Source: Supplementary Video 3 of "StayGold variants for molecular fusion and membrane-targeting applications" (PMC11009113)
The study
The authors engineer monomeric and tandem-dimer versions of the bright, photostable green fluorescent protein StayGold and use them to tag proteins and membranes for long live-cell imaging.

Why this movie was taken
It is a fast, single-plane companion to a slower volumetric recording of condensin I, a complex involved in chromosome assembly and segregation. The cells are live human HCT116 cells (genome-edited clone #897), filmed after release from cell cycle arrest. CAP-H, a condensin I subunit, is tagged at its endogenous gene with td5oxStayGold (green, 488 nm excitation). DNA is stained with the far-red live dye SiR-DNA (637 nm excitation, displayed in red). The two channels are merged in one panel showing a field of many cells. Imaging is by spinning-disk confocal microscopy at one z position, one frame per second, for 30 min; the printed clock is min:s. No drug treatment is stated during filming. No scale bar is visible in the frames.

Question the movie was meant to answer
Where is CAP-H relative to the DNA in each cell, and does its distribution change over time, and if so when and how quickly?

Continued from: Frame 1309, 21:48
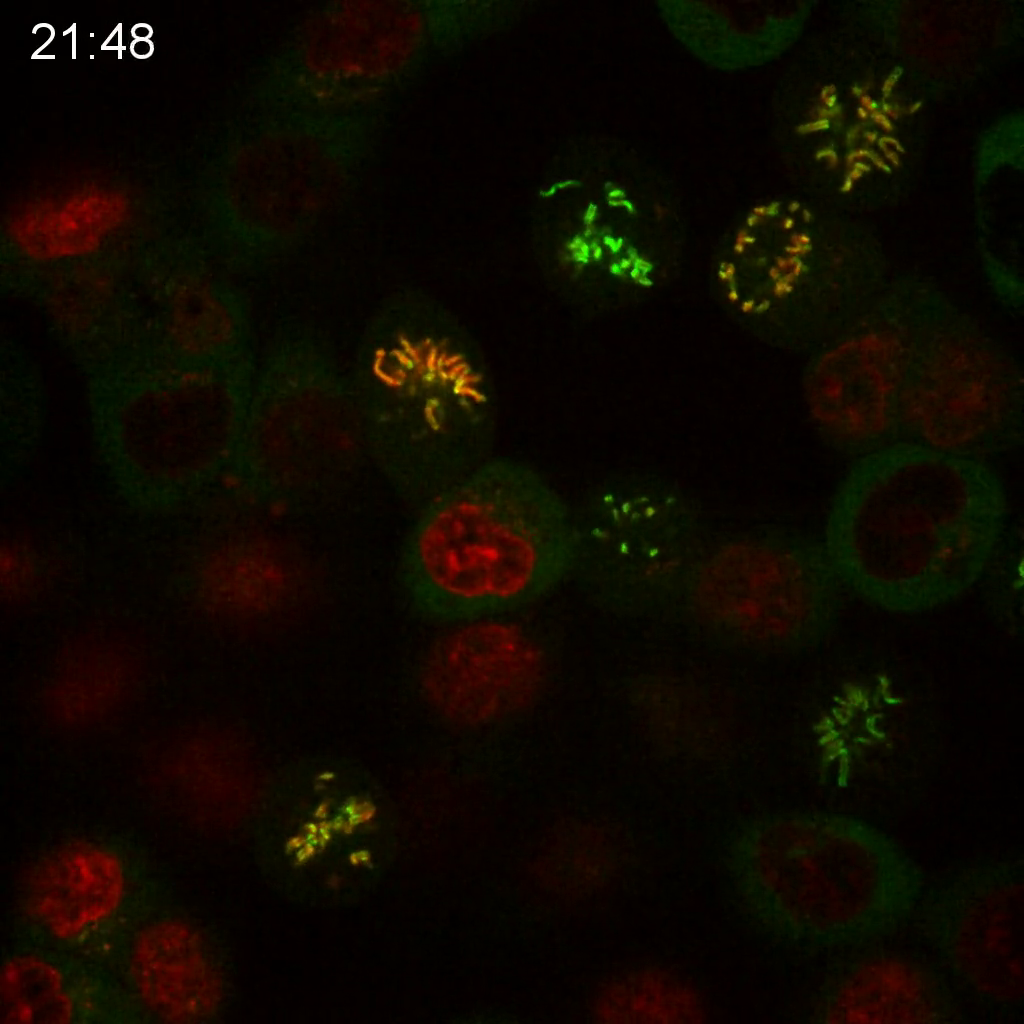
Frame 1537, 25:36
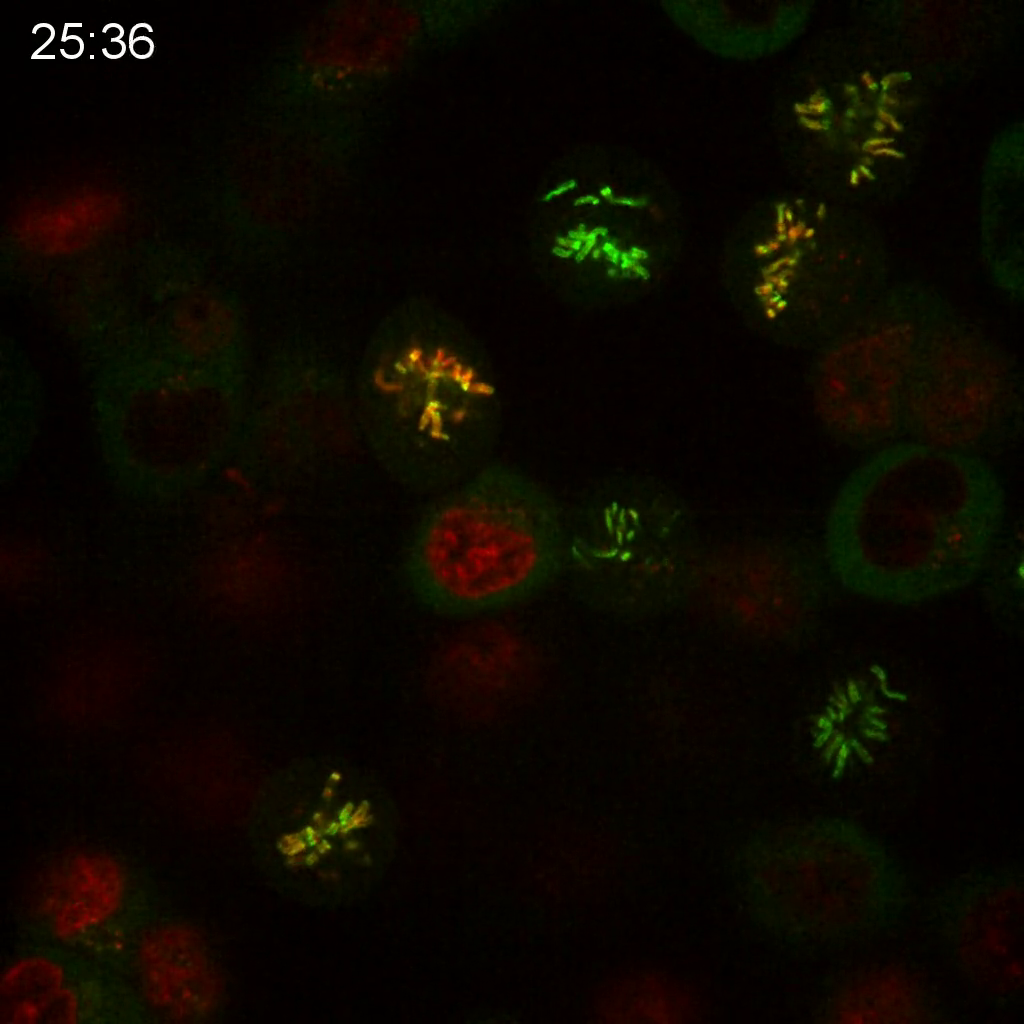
Spindle forces are now rearranging the last fully visible cell to load condensin I. In this upper-right cell the CAP-H-coated ring stays open until about 23:04, narrows by 23:44 and becomes a band by 24:56. The hollow thus lasts about eight minutes after CAP-H first rose, then closes in about two, most likely as microtubules draw chromosomes toward the spindle equator, although tilting could contribute. CAP-H on these chromosomes keeps rising meanwhile, so loading and alignment overlap.

In the small cluster right of centre, spots lengthen into parallel rods, so the same chromosomes probably swing into the plane. In the cell left of centre, the chromosome apart from the arc resolves into two CAP-H lines that splay at one end. These are probably sister chromatids whose arms are separating while centromeric cohesin holds.

The upper established cell aligns its main group more neatly but leaves a few chromosomes behind, and neither established cell enters anaphase. The nucleus below the cell left of centre still excludes CAP-H; its outline softens as neighbouring interphase nuclei blur too, so a focus shift explains its altered look.

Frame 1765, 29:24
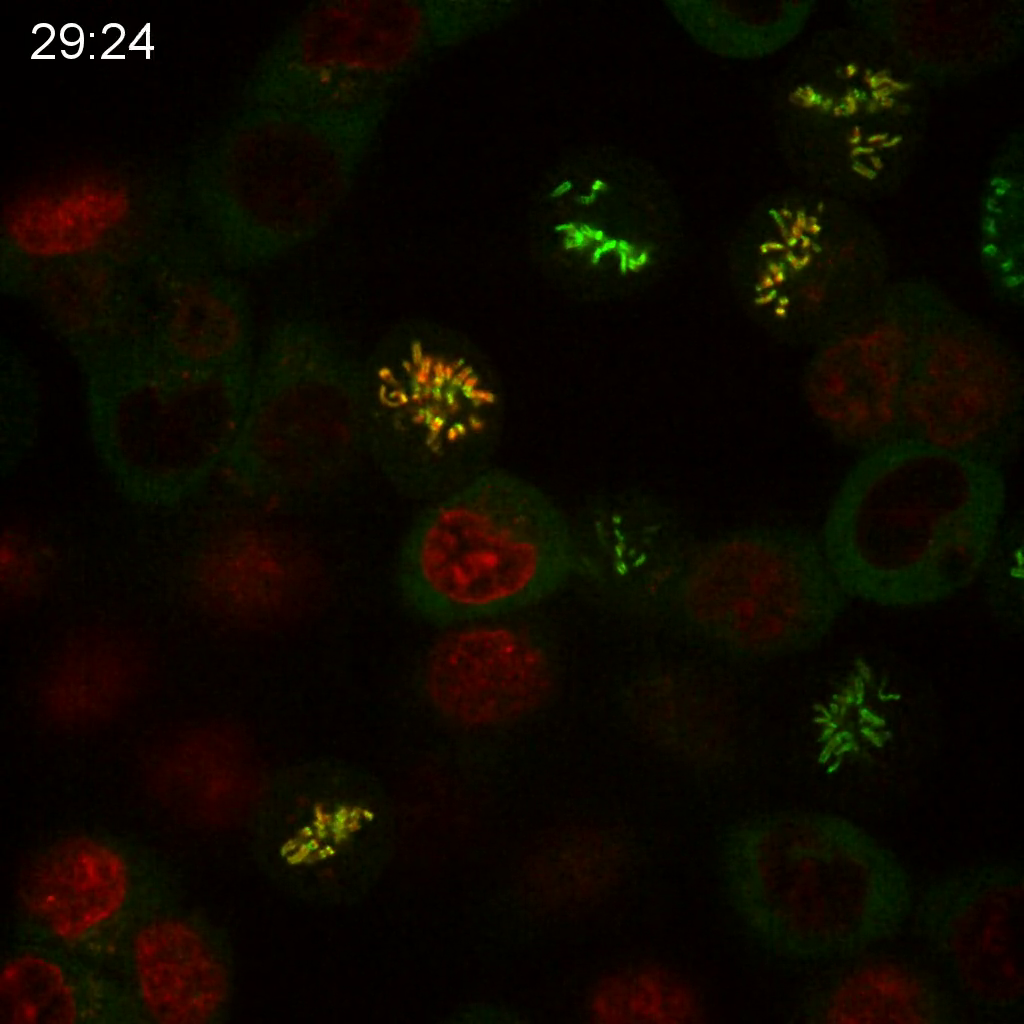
Condensin I is being captured in one more cell, cut off by the right edge near the top. At 25:36 its CAP-H is still cytoplasmic around a mostly empty nucleus. The nuclear space fills over the next minute or so, and discrete spots appear from about 27:00, then brighten strongly by 29:24 in a curved row that probably follows the former nuclear rim. Entry thus precedes visible coating. SiR-DNA is barely detectable here, so CAP-H itself marks the chromosomes.

In the topmost-right cell the rosette parts into a broad band and a smaller group of about five rods. The groups are unequal and some rods still show paired lines, so this looks like incomplete congression rather than anaphase.

In the cell left of centre, coated rods fill the space inside the arc, mainly after 28:08, making a fuller rosette. Spindle movements or a focal shift could bring them into view, since interphase nuclei sharpen too. The notched nucleus below regains its earlier texture and excludes CAP-H, so it shows no sign of prophase.

The lower established cell's outlying chromosome is no longer separate, probably through congression, and its chromosomes form a tighter band. The upper one keeps a few stragglers. Both retain CAP-H without anaphase.

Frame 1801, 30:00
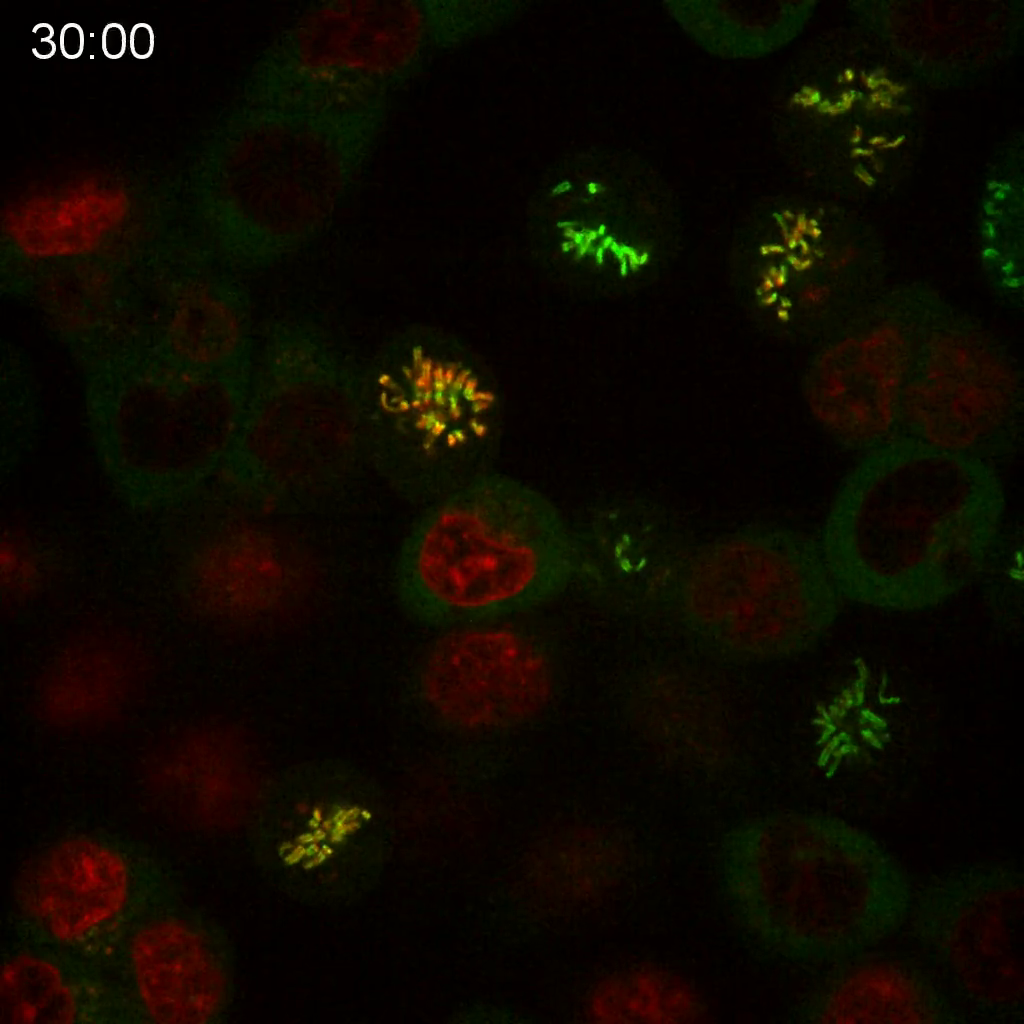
Condensin I keeps loading in the right-edge cell over these last 36 seconds: the row along its probable nuclear rim brightens by about a sixth, so accumulation continues before these chromosomes gather. Elsewhere CAP-H stays where it was, on the chromosomes of mitotic cells and in the cytoplasm of the others.

Spindle forces still move individual chromosomes. In the small cluster right of centre, a row of rods shortens to a hooked group, and one straggler in the upper established cell shortens to a spot; both probably tilt or leave the plane rather than lose CAP-H. In the rosette left of centre, CAP-H is relatively stronger on inner segments than on many outer arms, perhaps centromeric enrichment, though the two channels may not sample exactly the same depth. The topmost-right cell keeps its two unequal chromosome groups, which do not move apart as anaphase groups would.

The notched nucleus below the rosette still excludes CAP-H. Neither established cell enters anaphase, so 30 minutes capture loading but not release.

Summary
Condensin I compacts and stiffens mitotic chromosomes, and its access to DNA depends on the nuclear barrier. At 00:00, CAP-H is cytoplasmic in interphase and prophase cells but coats chromosomes in two mitotic cells. Prophase chromatin condenses for minutes without visible CAP-H, fitting known early compaction by condensin II. CAP-H then reaches the chromosomes cell by cell: a cell on the right edge from about 03:00; the cells right of centre and low on the right side together from about 06:40; left of centre and topmost-right clearly after 08:00; the upper-right holdout from about 15:00; and a second right-edge cell from about 27:00. CAP-H enters the nuclear space as the threads begin to load, matches the cytoplasm within about four minutes, and goes on accumulating on DNA as cytoplasmic signal falls, probably because DNA captures a limited pool after envelope breakdown.

Loading begins while chromosomes line the former nuclear rim. Rings later become rosettes or bands, as in the holdout by 24:56, probably through spindle forces. CAP-H persists on chromosomes to 30:00, with no anaphase seen.

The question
The movie answers the question partly. Location is clear: CAP-H is cytoplasmic around interphase and prophase nuclei (00:00) and on chromosomes in mitotic cells, with paired lines that are probably sister chromatid axes. Change over time is also clear: the cell left of centre has weakly loaded threads at 08:52 and coated ones at 14:20, while its upper-right neighbour is bare at 14:20 and coated by 18:08. Loading is gradual. In the cell left of centre, CAP-H on DNA passes a tenth of its prometaphase level at about 07:30, half at 11:10 and nine-tenths at 15:15. Exact rates remain uncertain because focus and chromosome positions shift in the single plane. Envelope breakdown is inferred from CAP-H entry, since no envelope marker is present. Redistribution at anaphase, where other work finds a second wave of condensin I binding (PMC6028534), is unanswered.

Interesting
1. Loading lags compaction by a variable time: the upper-right holdout has condensed threads at 08:52 but loads only from about 15:00. The difference between neighbours is clear; its cause, such as different timing of barrier loss or CDK1 activation, is a guess. A nuclear import reporter imaged with CAP-H, plus acute CAP-H2 depletion, would test it.

2. The two established mitotic cells stay without anaphase for 30 minutes, and the upper one still has stragglers at 30:00. The slower volumetric companion shows no anaphase either, even in a cell that loads within its first few minutes and is followed to 00:29, so one-second imaging need not be the cause. Checkpoint signalling, recovery from arrest, or light and dye stress remain possible; in four other human lines SiR-DNA spared congression but disrupted anaphase (PMC10509460). MAD2 imaging, checkpoint inhibition, and dye-free or low-light controls would separate these.

3. The CAP-H to SiR-DNA ratio differs strikingly between mitotic cells. At 30:00 SiR-DNA on coated chromosomes varies more than twentyfold, from barely detectable in the upper right-edge cell to strong in the cell left of centre, whereas CAP-H varies less than threefold. The upper established cell combines the brightest CAP-H with modest SiR-DNA. Uneven dye uptake or efflux seems likelier than different condensin loading, with moderate confidence; U-2 OS cells also stain unevenly until an efflux inhibitor is added (PMC4600740). Tagged histone H2B, an efflux inhibitor and calibrated CAP-H counting would distinguish them.

